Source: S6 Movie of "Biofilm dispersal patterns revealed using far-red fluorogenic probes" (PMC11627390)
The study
The authors label living Vibrio cholerae with a fluorogen-activating protein and a far-red dye, film unperturbed biofilms growing on glass in still medium at 30°C, and ask how cells leave them (dispersal) in wild type and in mutants.

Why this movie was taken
It shows the ΔrbmA mutant, which lacks RbmA, a matrix protein known to connect cells to one another; such mutants can still form biofilms. The cells should carry the protein dL5 in the periplasm, bound to the dye MG-2P, so whole cells appear in magenta to white (brighter means more far-red signal); this is the paper's general labelling method, not stated in the caption. Spinning-disc confocal, 100× objective. Left: one x-y slice, with clock (hours:minutes) and 10 µm scale bar. Right: x-z projection, a side view, with no scale bar of its own. Stacks in the study were taken every 10 min. The printed clock runs from 00:00 to 11:50 in the usable frames; which stage of the biofilm its zero marks is not stated.

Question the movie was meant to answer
Without RbmA, how do the position, packing and number of cells in a biofilm change over time?

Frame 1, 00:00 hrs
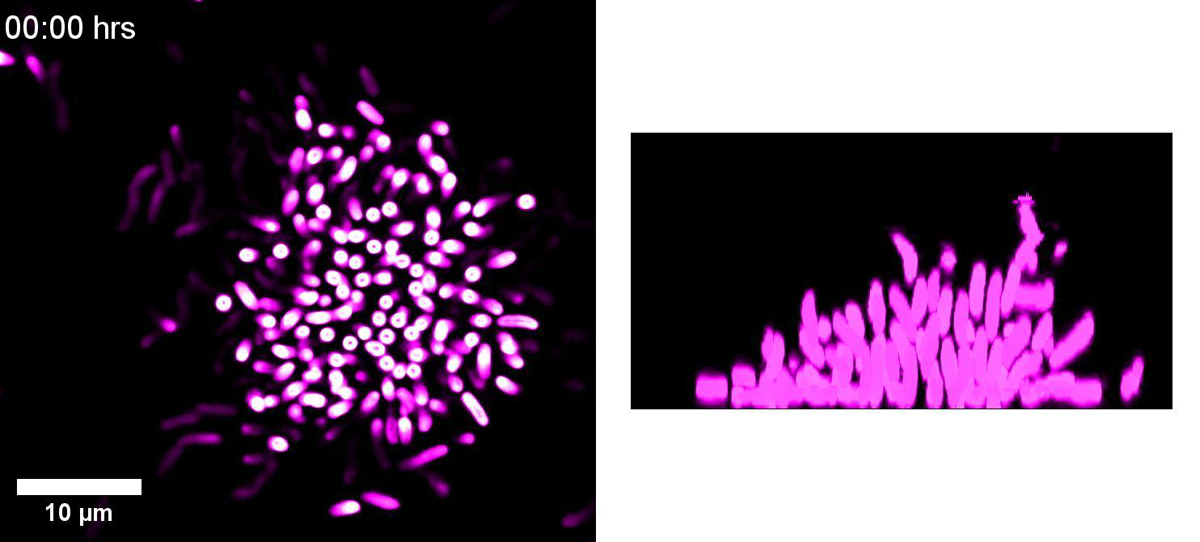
*Vibrio cholerae* builds a biofilm by dividing on a surface while secreting Vibrio polysaccharide and matrix proteins. In other work, Bap1 and RbmC bind the community to its substrate and help enclose the cells, while RbmA ties neighbouring cells together (PMC11695861). When nutrients fall and density rises, wild-type cells stop making matrix, digest it and swim away (PMC7768729). This strain lacks RbmA, so the movie tests what holds cells in place, and how many stay, when that tether is missing.

At clock zero the mutant already has a mound of well over a hundred cells, so RbmA is not needed to assemble one. Cells in the core stand upright on the glass, appearing end-on as round profiles, many with dim centres as expected for a periplasmic label, and as parallel upright rods in side view. Cells toward the rim tilt outward, and some at the base lie flat. Growing cells probably squeeze one another while gripping the glass, tipping the central ones up; ΔrbmA biofilms make this pattern in other work, and lose it without Bap1 and RbmC (PMC8599862). Dark gaps separate many neighbours: cells cover roughly 60% of the core in the slice, against about 90% or more in the study's other strains at their clock zero. That fits looser packing without RbmA, although this mound is smaller and perhaps younger. A few cells project from the top, perhaps weakly held; one frame cannot show whether any are leaving.

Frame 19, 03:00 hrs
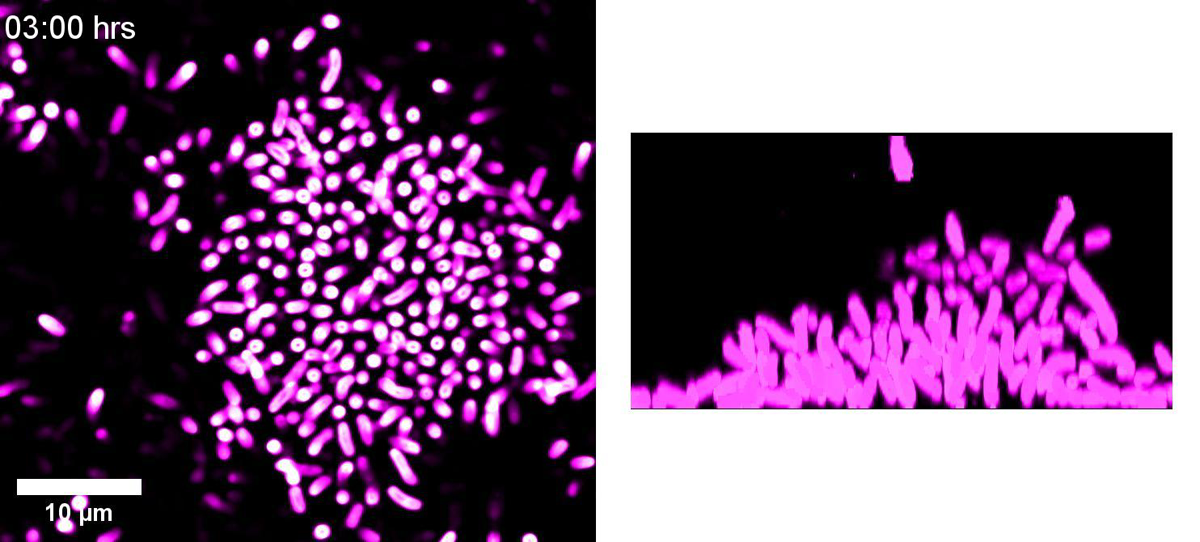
The mutant is still in net growth: division is adding cells faster than the mound loses them. Its footprint widens steadily from about 25 to about 30 µm, and the slice goes from roughly 190 cells to 330. It spreads more than it rises, probably because cells without RbmA tethers slide past one another as growth pushes them outward.

The core keeps its upright, parallel rods, but its grip on the glass is already becoming patchy. From about 01:40 dark notches open between the feet of the upright cells, and by 03:00 cells meet the glass along about two thirds of the core's breadth in side view, down from about 90% at the start. Crowding may be prising some cells upward. From about 02:00 a looser layer builds on top, with cells lying sideways or at mixed angles; they may be daughters pushed up from below or cells that settled there. One shoulder meanwhile sinks by a couple of micrometres, so the top is also being redistributed or locally shed.

Cells projecting above the mound change between time points, and some have jagged outlines, suggesting movement during the stack. One cell now sits well clear of it, but I can't tell whether it left or was swimming past. More cells also dot the surroundings, through arrival, local division or escape. None of this yet amounts to dispersal.

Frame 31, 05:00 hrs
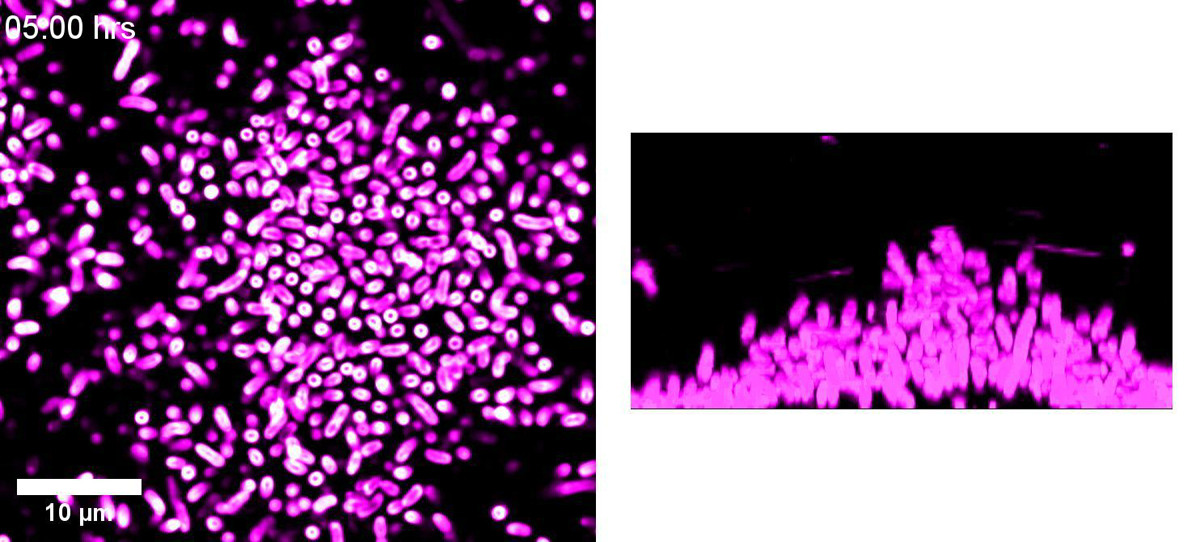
The mutant population is still growing, but its gains now go mostly into the surroundings rather than into height. The mound's summit stays about as high as at 03:00, while cells fill the ground around it, slowly until about 04:00 and then faster, so the rim is hard to define. Several upright cells at that rim keep their places while others beyond them come and go, which suggests a mix of firmly and weakly held cells. Local division, outward spreading and settling could all contribute.

Under the core, the gaps at the glass widen and join: by 05:00 only about 40% of its breadth still reaches the base in side view, while the flanks cover the glass completely. The middle of the mound is therefore losing its foothold as the edge gains one, perhaps because crowded cells are pushed up or basal cells leave.

In the side view the long, parallel rods have given way to shorter, more mixed cells, though many central cells still stand upright. Cells may be dividing faster than they elongate, as bacteria often do when nutrients run low, but cells lying in the slice are still typically about 2.3 µm long, so tilting may explain part of the change.

Thin streaks above the mound, seen repeatedly, are probably swimming cells caught in single slices. They show traffic in the medium, not where it came from; with cell numbers rising, I see no net dispersal.

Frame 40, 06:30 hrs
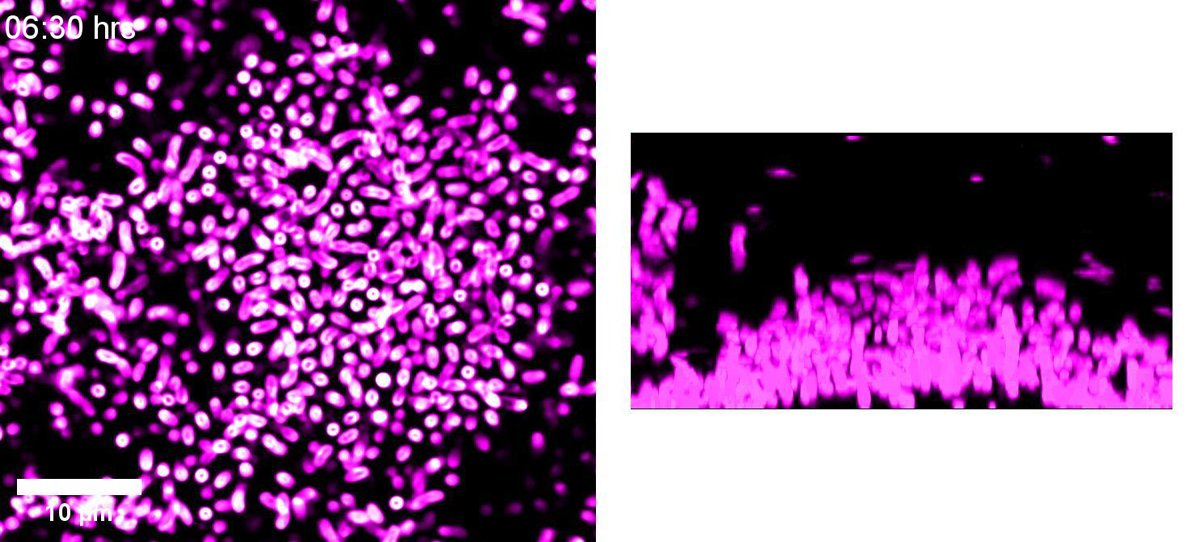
The mutant mound is changing from a peak into a broad dome, so gain and loss now seem to differ by region. From about 05:30 its summit sinks by roughly a fifth while its shoulders fill in. Without RbmA tethers, top cells probably slip sideways or let go as growth continues lower down, but I can't follow individual cells well enough to separate the two. Upright cells persist in the core, yet fewer than half of that core's breadth reaches the glass, so they stand largely on scattered feet and on the flanks rather than on a continuous anchored layer. A small gap opens among core cells by 06:20 and remains at 06:30, perhaps from local loss or shifting.

Beside the mound, cells gather into a tangled cluster by 06:20, and at 06:30 a tall, loose column stands at the edge of the side view. Ten minutes is too short for division to build it, so cells probably drifted or settled there as a clump; whether they came from this mound is unknown. Overall cell number is still rising slowly, so this is turnover rather than net dispersal.

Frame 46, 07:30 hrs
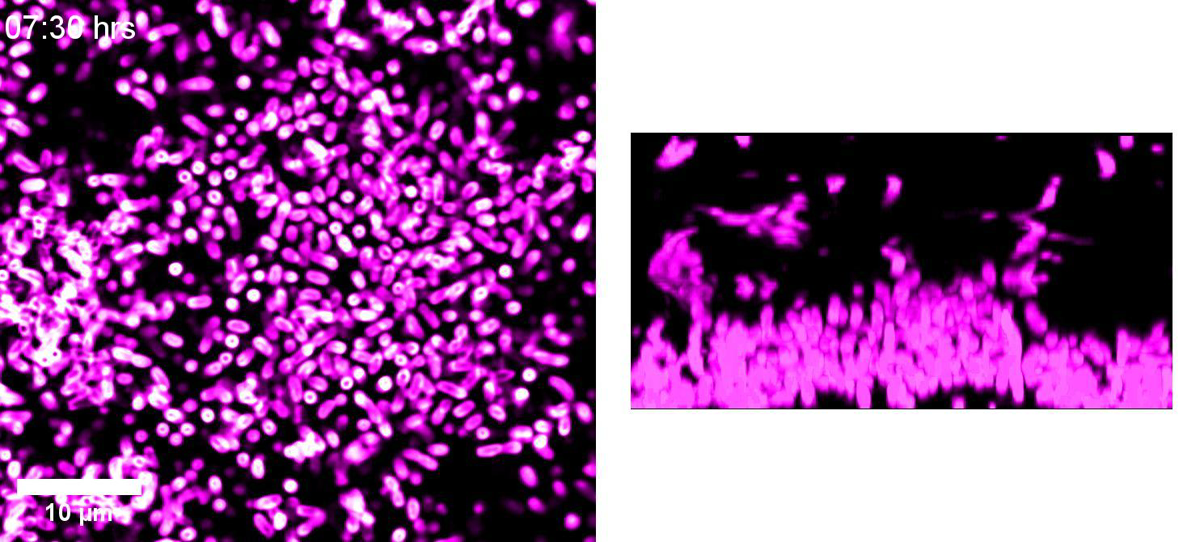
The mutant is turning from a separate mound into part of a surface lawn. Cells fill the low ground beside it, mostly by 07:00, into a nearly continuous layer of largely upright cells, while the summit sinks only slightly. Growth on the glass and settling probably both contribute. The core still has upright rods, but only some of them reach the glass, more of its cells lie obliquely, and the small gap seen at 06:30 is no longer distinct, which favours shifting over lasting local loss.

Above this layer, cells form loose aggregates whose hold varies. The tall column at 06:30 was mostly gone by 06:40, so it had not settled firmly. Another clump appears beside the mound by 06:50 and stays, thinning by 07:20 and becoming a tangle on a narrow stalk at 07:30, with strands and clumps in the medium. Cells evidently cohere without RbmA, but weakly. In other work, free polysaccharide from ageing ΔrbmA biofilms pushes uncoated cells together into loose aggregates (PMC11695861), which could act here, as could pili. Their origin is unresolved, and the attached population shows no clear net loss.

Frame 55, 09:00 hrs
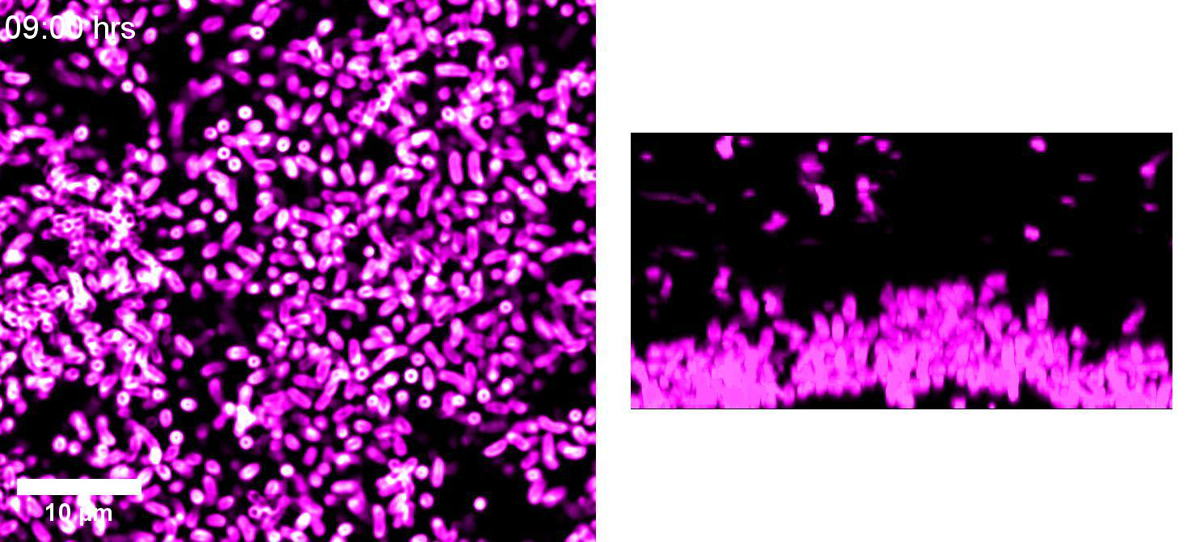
The mutant has stopped gaining ground: the number of cells in the slice has levelled off at about 550 since 07:00, so arrivals and division now roughly balance losses. The summit sinks slightly below its 07:30 height, and by 09:00 the mound's shoulders and the lawn beside it are somewhat lower than at 08:40, with gaps separating the mound from the neighbouring cluster. Other rim areas stay filled, and that lawn had only just thickened, so this is redistribution more than dispersal. In wild type, starvation and crowding lower matrix production, and a similar shift may be beginning here.

Anchoring remains uneven. A tall upright rod, or a stack of rods, at the mound's edge holds its place through 08:40 but is less distinct at 09:00, having tilted, shortened or been hidden by neighbours. Beneath the core, cells now reach the glass along only about a third of its breadth, and more core cells lie obliquely.

Above them, the stalked tangle shrinks by 07:40 and is gone by 08:00. A column hanging clear of the lawn at 08:20 is absent by 08:30. Streaks are plentiful, especially at 08:30, consistent with active swimming, but they don't reveal whether those cells came from this biofilm.

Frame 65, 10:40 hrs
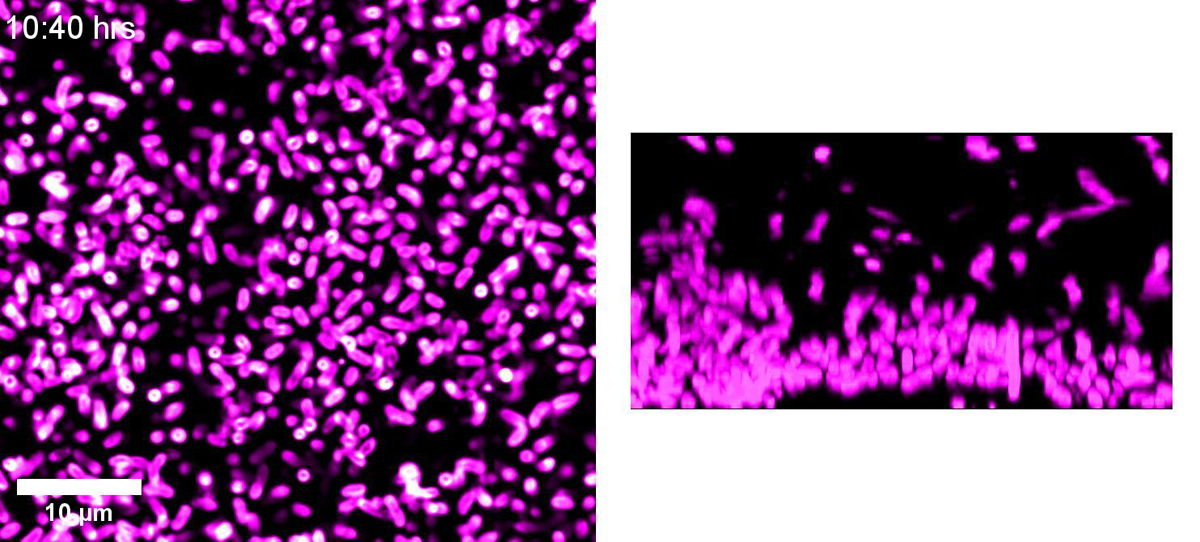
The mutant mound is now losing cells, while the surface beside it gains them in bulk. From about 09:30 the summit sinks in small steps, ending roughly 15% lower than at 09:00, and by 10:40 core cells in the slice are sparser by about a fifth, with wider gaps. Between 10:30 and 10:40 the whole slice also drops by about a tenth, the first clear fall in cell number. Cells there are probably detaching as matrix production falls, though sideways slipping could contribute.

Alongside, a broad raft of cells hangs above the lawn by 09:40, separated from it by a gap at 09:50. By 10:10 it is a pile resting on the lawn, and by 10:40 its upper part has thinned. Such fast arrival points to settling of a pre-formed aggregate, so loose cohesion survives without RbmA, but its origin is unknown. Together these changes argue for local loss masked by settling, not yet wholesale dispersal.

At the mound's flank, a tall upright rod or stack holds the same spot from about 09:20. It is an exception, because the core beside it has largely come off the glass: by 10:00 cells reach the base along only about 15% of the core's breadth, while the flanks still cover it.

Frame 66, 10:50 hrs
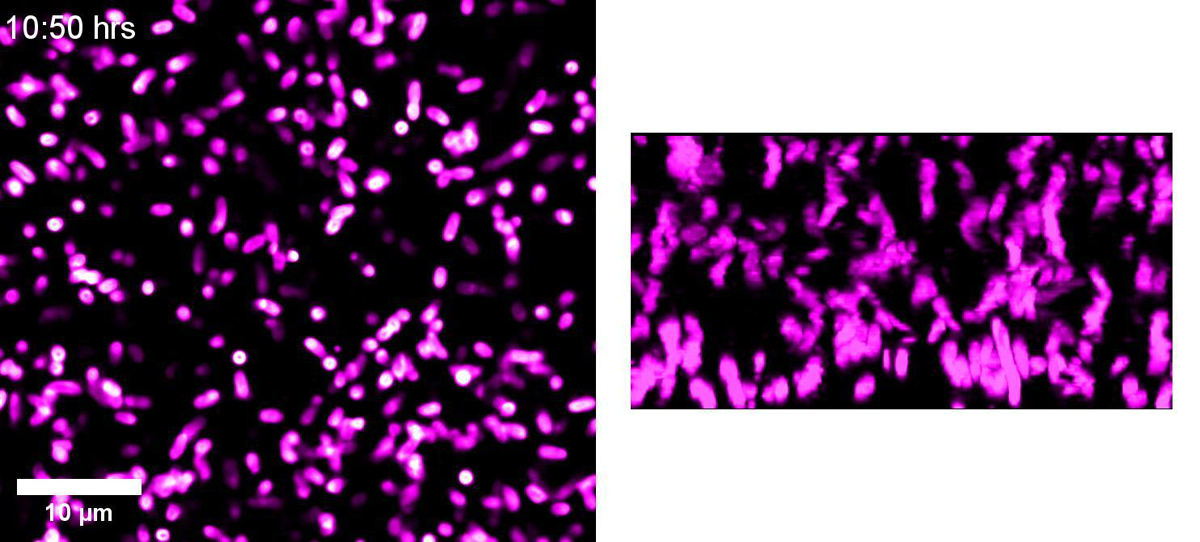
The mutant population has abruptly come apart: within one 10-minute step, the mound and the surrounding lawn break up, the first field-wide collapse from the surface. Cells in the slice fall from about 480 to 270, and the layer that covered the glass at the flanks loses about half its extent.

In the same step wavy, upright columns of signal replace the brief streaks in the medium. In the study's wild type, and in its ΔcheY, ΔlapG and ΔrbmB strains, the medium makes the same switch within one or two steps while the attached cores stay in place. Much of the new signal is therefore probably planktonic cells that have stopped swimming and so are caught in plane after plane, with cells from this mound added. Related bacteria slow and lose flagella when nutrients run out (PMC6424402).

What sets this mutant apart is that its mound fails as well. Starved ΔrbmA cells lose their polysaccharide coat and are then repelled by the matrix in other work (PMC11695861), which could explain so fast a release. The tall rod at the flank and a couple of short upright cells keep their places, so the view hasn't shifted. A fluid disturbance could have torn weakly held cells loose, and this step cannot exclude it.

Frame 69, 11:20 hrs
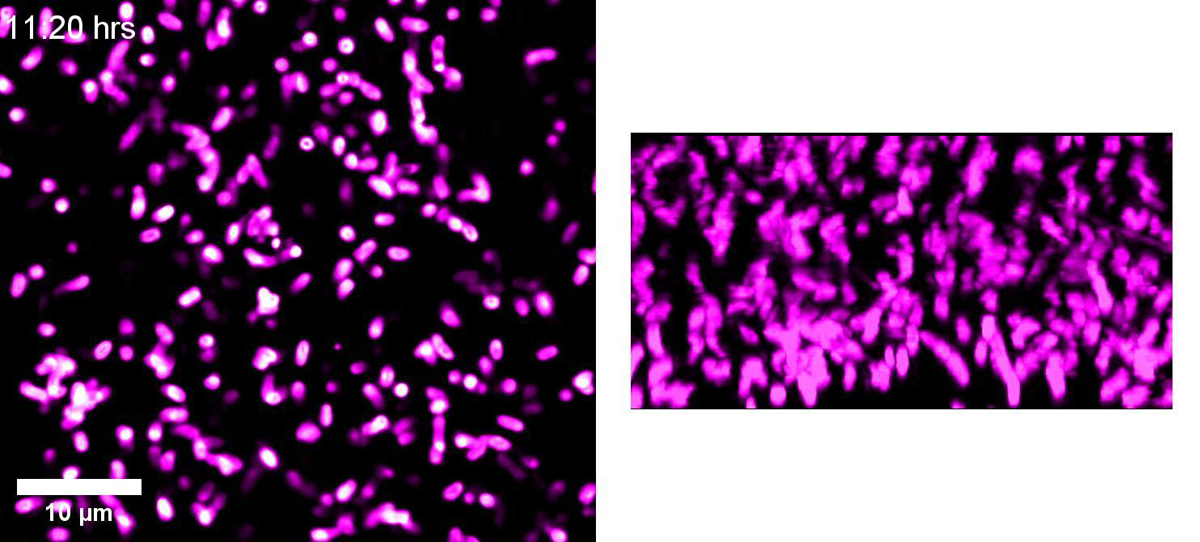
The mutant biofilm does not rebuild: its cells now exist mostly as a loose, shifting suspension over a few that still hold their places. The slice stays as sparse as at 10:50, with no packed core. The medium, still patchy at 11:00, fills to the top of the imaged volume by 11:10 and remains full at 11:20. These are probably slow, no longer swimming cells, both released here and already in the medium nearby; wild-type medium stays similarly full after its own switch. Losing attachment is therefore not the same as leaving the area.

Almost none of the suspended cells or clumps keep their place from one step to the next, and jagged outlines at 11:10 suggest movement during the stack. Some cells gather into loose clumps near the base, perhaps by settling.

The flank rod or stack, a pair of short upright cells and a few other cells in the slice hold their positions, so some hold survives in a minority; only the rod clearly reaches the glass. Failure to re-form argues for lasting loss of hold, but does not rule out a disturbance at 10:50 or continuing flow.

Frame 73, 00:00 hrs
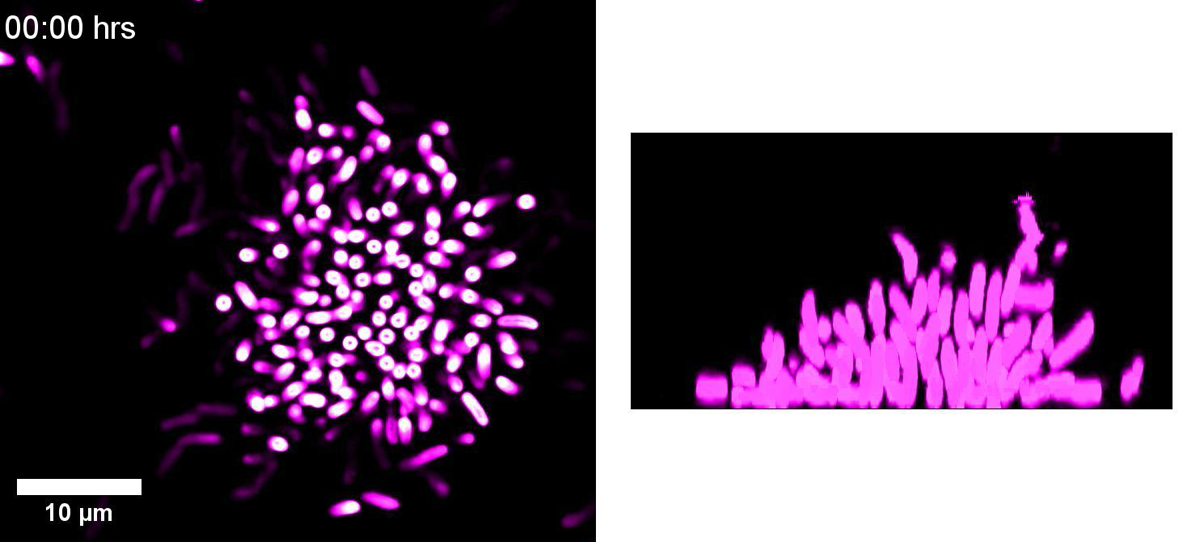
The mutant biofilm stays dispersed through 11:50, the last time point; the compact mound is the movie restarting at 00:00, not regrowth. From 11:30 to 11:50 the slice stays sparse, and suspended cells and strands fill the imaged depth, reshuffling between steps. A pile of cells gathers near the base by 11:40 but is mostly gone by 11:50, so settling doesn't restore durable attachment.

Retention is still loosening in places: the flank rod or stack persists through 11:40, but by 11:50 its top and a thin neighbour are gone while its lower end stays, probably because cell-to-cell hold fails before this foot does. The short upright pair keeps its place above a dark gap, so residual matrix rather than the glass may hold it.

Upright cells look shorter than the long rods of the starting mound, as expected under starvation, but cells lying in the slice are typically about 2.3 µm at both ends of the movie, so any shortening is modest. RbmA is thus dispensable for assembly. In the wild-type movie the core instead stays nearly motionless for hours after its surroundings disperse, which suggests that RbmA helps keep a remnant in place; one biofilm of each strain can't prove it, and a disturbance remains possible.

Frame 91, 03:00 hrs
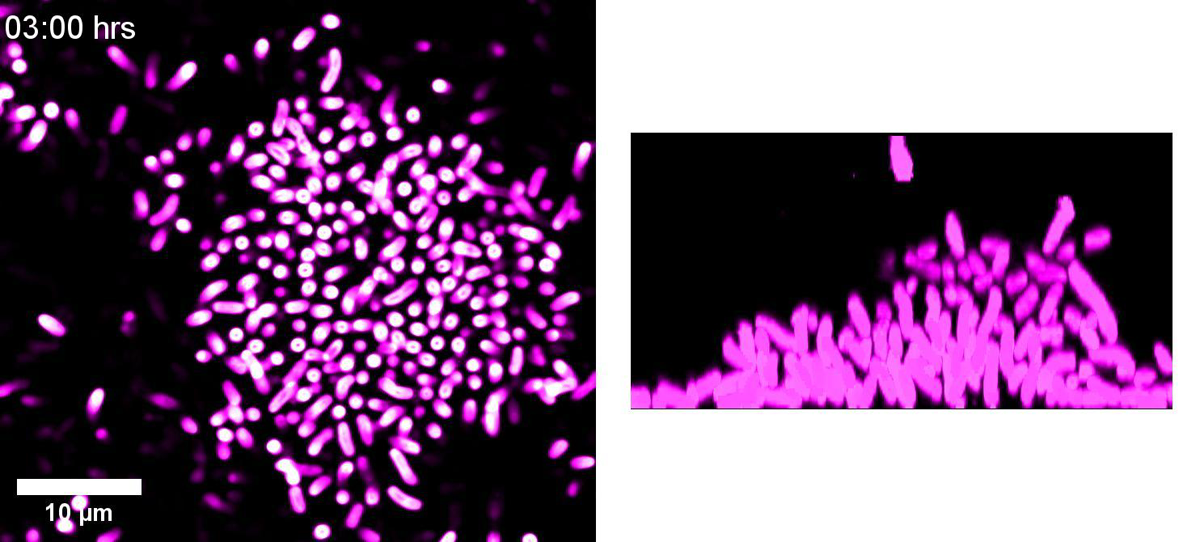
The movie is replaying, so this is the same early growth phase and not a second round of biofilm formation after the collapse. The mutant again gains cells overall as its footprint widens to about 30 µm, and most core rods stay upright, although notches open between their feet from about 01:40, so fewer of them meet the glass.

Loss or rearrangement at the top also begins early. Cells projecting from the mound rarely persist for 30 minutes, and one shoulder clearly sinks between 02:00 and 03:00 as its upper cells disappear, while disordered cells accumulate over the core and the opposite shoulder. The upper layer is therefore building and being redistributed or locally shed at once. Probably newly displaced cells lack a glass anchor and, without RbmA, a firm hold on their neighbours. The pattern of cells in the core changes noticeably within each 10-minute step, and more so by 03:00 than at the start.

Faint cells lying beside the mound also fade by about 02:00. They may have left or dropped out of the slice, so they don't establish early dispersal.

